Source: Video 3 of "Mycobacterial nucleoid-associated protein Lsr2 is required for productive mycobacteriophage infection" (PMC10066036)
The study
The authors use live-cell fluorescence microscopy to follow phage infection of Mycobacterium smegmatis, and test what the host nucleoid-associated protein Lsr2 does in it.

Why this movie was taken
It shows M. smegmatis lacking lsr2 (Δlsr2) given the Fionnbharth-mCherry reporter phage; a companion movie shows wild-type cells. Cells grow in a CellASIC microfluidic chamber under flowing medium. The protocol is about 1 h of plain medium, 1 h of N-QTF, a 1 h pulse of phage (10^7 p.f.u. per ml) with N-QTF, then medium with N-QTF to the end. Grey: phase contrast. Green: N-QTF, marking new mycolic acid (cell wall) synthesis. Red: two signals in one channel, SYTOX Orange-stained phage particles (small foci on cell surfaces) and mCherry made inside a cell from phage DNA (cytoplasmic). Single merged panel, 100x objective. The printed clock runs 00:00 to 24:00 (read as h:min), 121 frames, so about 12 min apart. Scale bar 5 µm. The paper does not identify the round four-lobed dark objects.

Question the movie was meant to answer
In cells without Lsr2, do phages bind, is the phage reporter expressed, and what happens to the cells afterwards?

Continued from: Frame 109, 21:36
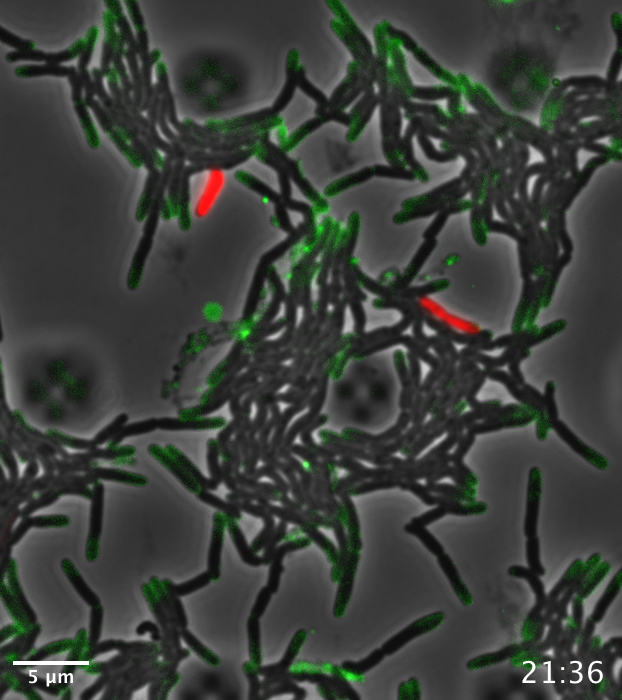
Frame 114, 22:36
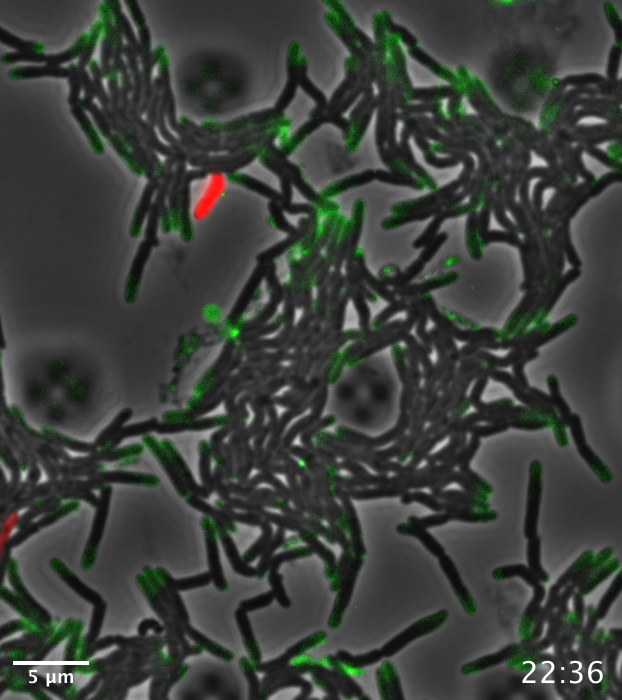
A late infection completes its course quickly in the rod on the right-hand network's upper edge. This Δlsr2 cell loses all its mCherry between 21:36 and 21:48, about 1.6 hours after it was first seen positive, leaving pale remains with mottled N-QTF. Its timing matches the late rod that ruptured by 19:00, and both reached similarly strong mCherry, this one slightly more. The upper-left chain's short cell, brighter than either, still neither grows nor bursts, so expression level again fails to predict lysis.

In the far-left cluster, a cell at the edge of view is barely positive at 21:36 and brightens through 22:36. Its phage source could lie out of view.

The crowded neighbours of the central cluster's lysed cell remain mCherry-negative over an hour later. Perhaps few infectious progeny emerged, or those cells' old, unlabelled flanks bind phage poorly.

Uninfected poles gain roughly 0.3–1.1 µm, and two chains kink sharply around 22:00–22:12, consistent with V-snapping or with buckling as crowded arms grow against each other.

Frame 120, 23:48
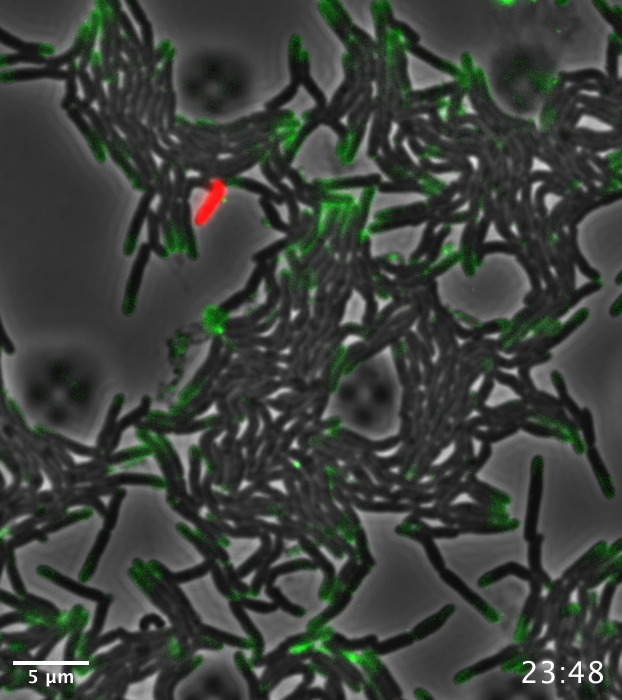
The late infection in the far-left cluster ends in probable lysis: the edge cell keeps its mCherry through 22:48 and has lost it by 23:00, about 1.3 hours after turning positive. N-QTF already labels that site at 23:00 and gathers there through 23:48, as at earlier remnants, though the cell lay partly out of view.

No new cell becomes visibly mCherry-positive. Neighbours of the cells that lysed at 21:24 and 21:48 remain negative after two hours or more, longer than the hour from binding to expression in the pulse, so rapid local spread has not happened there; slower infections cannot be excluded, since one suspected reinfection took about two and a half hours to show. The upper-left chain's short cell is now the only positive one visible. It has held mCherry for some 20 hours without growing or lysing, so its envelope must still retain protein.

Most uninfected Δlsr2 poles gain about 0.3–0.9 µm, an N-QTF band in a lowest-chain rod suggests a new septum, and growing arms join clusters. Without Lsr2, Fionnbharth binds, expresses and lyses cells here, but uninfected cells outgrow the losses.

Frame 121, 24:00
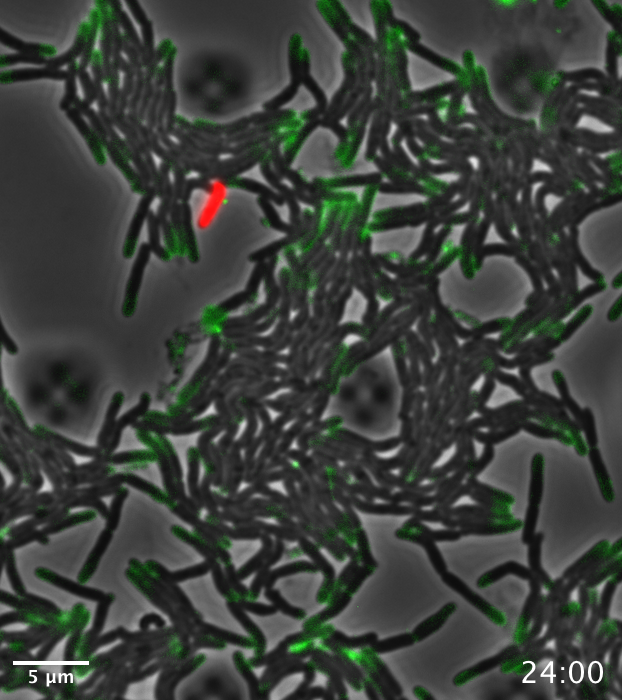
The Δlsr2 population ends the movie still growing, with no new mCherry-positive cell and no visible lysis in these last 12 minutes. Uninfected free poles mostly advance 0.1–0.2 µm, about as expected from the 0.5 µm per hour or so seen throughout. Just right of the far-left cluster, a rod whose N-QTF-labelled tip meets the next chain swings from nearly level to a slant within one frame. Growth against that neighbour may have buckled it, or a junction at its base may have snapped; the frames do not separate these.

The upper-left chain's short cell pivots slightly but keeps its length and mCherry, so its infection remains unresolved after some 20 hours.

Overall, Lsr2 is not required for Fionnbharth to bind, express its reporter or lyse cells. The survivors need not be resistant: chance escape, poor binding to old wall, or progeny washed away by flow could each explain them. Whether Lsr2 changes infection efficiency or timing needs the wild-type movie.

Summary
Fionnbharth must cross a mycolic-acid-rich envelope to deliver DNA into Δlsr2 cells. Before phage arrive, the cells elongate and N-QTF labels their poles and septum-like bands (00:48–01:00). Phage foci appear by 01:36, mainly on this newly built envelope. Interior haze in two cells (01:48–03:36) fades again and was probably SYTOX Orange. mCherry is convincing in other cells by 02:48 and strong by 03:48, while expressing cells stall. Septa probably confine mCherry, letting negative sisters grow beside expressing ones.

The first visible lysis falls between 05:24 and 05:36. Cells lose mCherry first, and N-QTF often brightens their remains afterwards, probably by entering broken envelope. Further cells lyse until about 23:00. New expression from 09:00 onwards, especially its successive onsets above the bundle at 14:36–19:00, probably reflects reinfection by released progeny, although slow pulse infections could contribute. mCherry-negative cells meanwhile elongate and divide, outgrow the losses and form dense clusters by 24:00, when phase-dark cell area is over three times that at 01:36. One bright cell remains, neither growing nor lysing.

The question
Phages bind cells lacking Lsr2, and the reporter is expressed: foci appear from 01:36, and cell-wide mCherry is clear from 02:48 to 03:48. Most expressing cells stop elongating and later lyse, shown by abrupt mCherry loss and collapse at 05:24–05:36, 11:48–12:24 and 21:36–21:48, while mCherry-negative cells multiply through 24:00. The movie therefore answers all three descriptive parts clearly for this field.

It answers the role of Lsr2 only partly. Lsr2 is not essential for binding, expression or lysis. In the companion wild-type movie, roughly 60% of the cell-interior area carries signal in the phage channel at 05:36, against about a third here; most of those cells have lysed by 06:48, and cell area is then almost flat to 24:00. Loss of Lsr2 thus may lower the frequency of productive infection, but one field of each strain cannot establish it. Phage and mCherry also share a channel, so binding cannot be linked securely to DNA delivery in each cell.

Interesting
1. One short cell holds bright mCherry from about 02:48 to 24:00 without growing or bursting, staying about 3.9 µm long while its mCherry climbs slowly from 05:36 to about 21:36. Its lysis may have failed, or the infection aborted. The persistence is certain, the cause unknown. Labelling phage DNA and capsids, with a membrane-potential dye, would show whether particles assemble and the cell is alive.

2. Five late infections lyse about 1.3–2.4 h after visible expression (16:36–23:00), but two others that also began late took almost four and about twelve hours, and pulse-infected cells range from under three hours to about ten. Late infection is therefore not reliably faster. Local phage dose or host state might explain the spread. I am only moderately confident: few cells were followed, and onset depends on detection. Varying phage dose and timing single cells would test it.

3. Phage foci favour N-QTF-rich poles, and crowded neighbours of the 21:24 lysis stay mCherry-negative. New envelope may expose receptors that old wall hides. The bias is visible, but its link to escape is speculative. Pulsing spectrally distinct labelled phage onto growing and growth-arrested cells, and re-exposing survivors, would separate poor access from resistance.

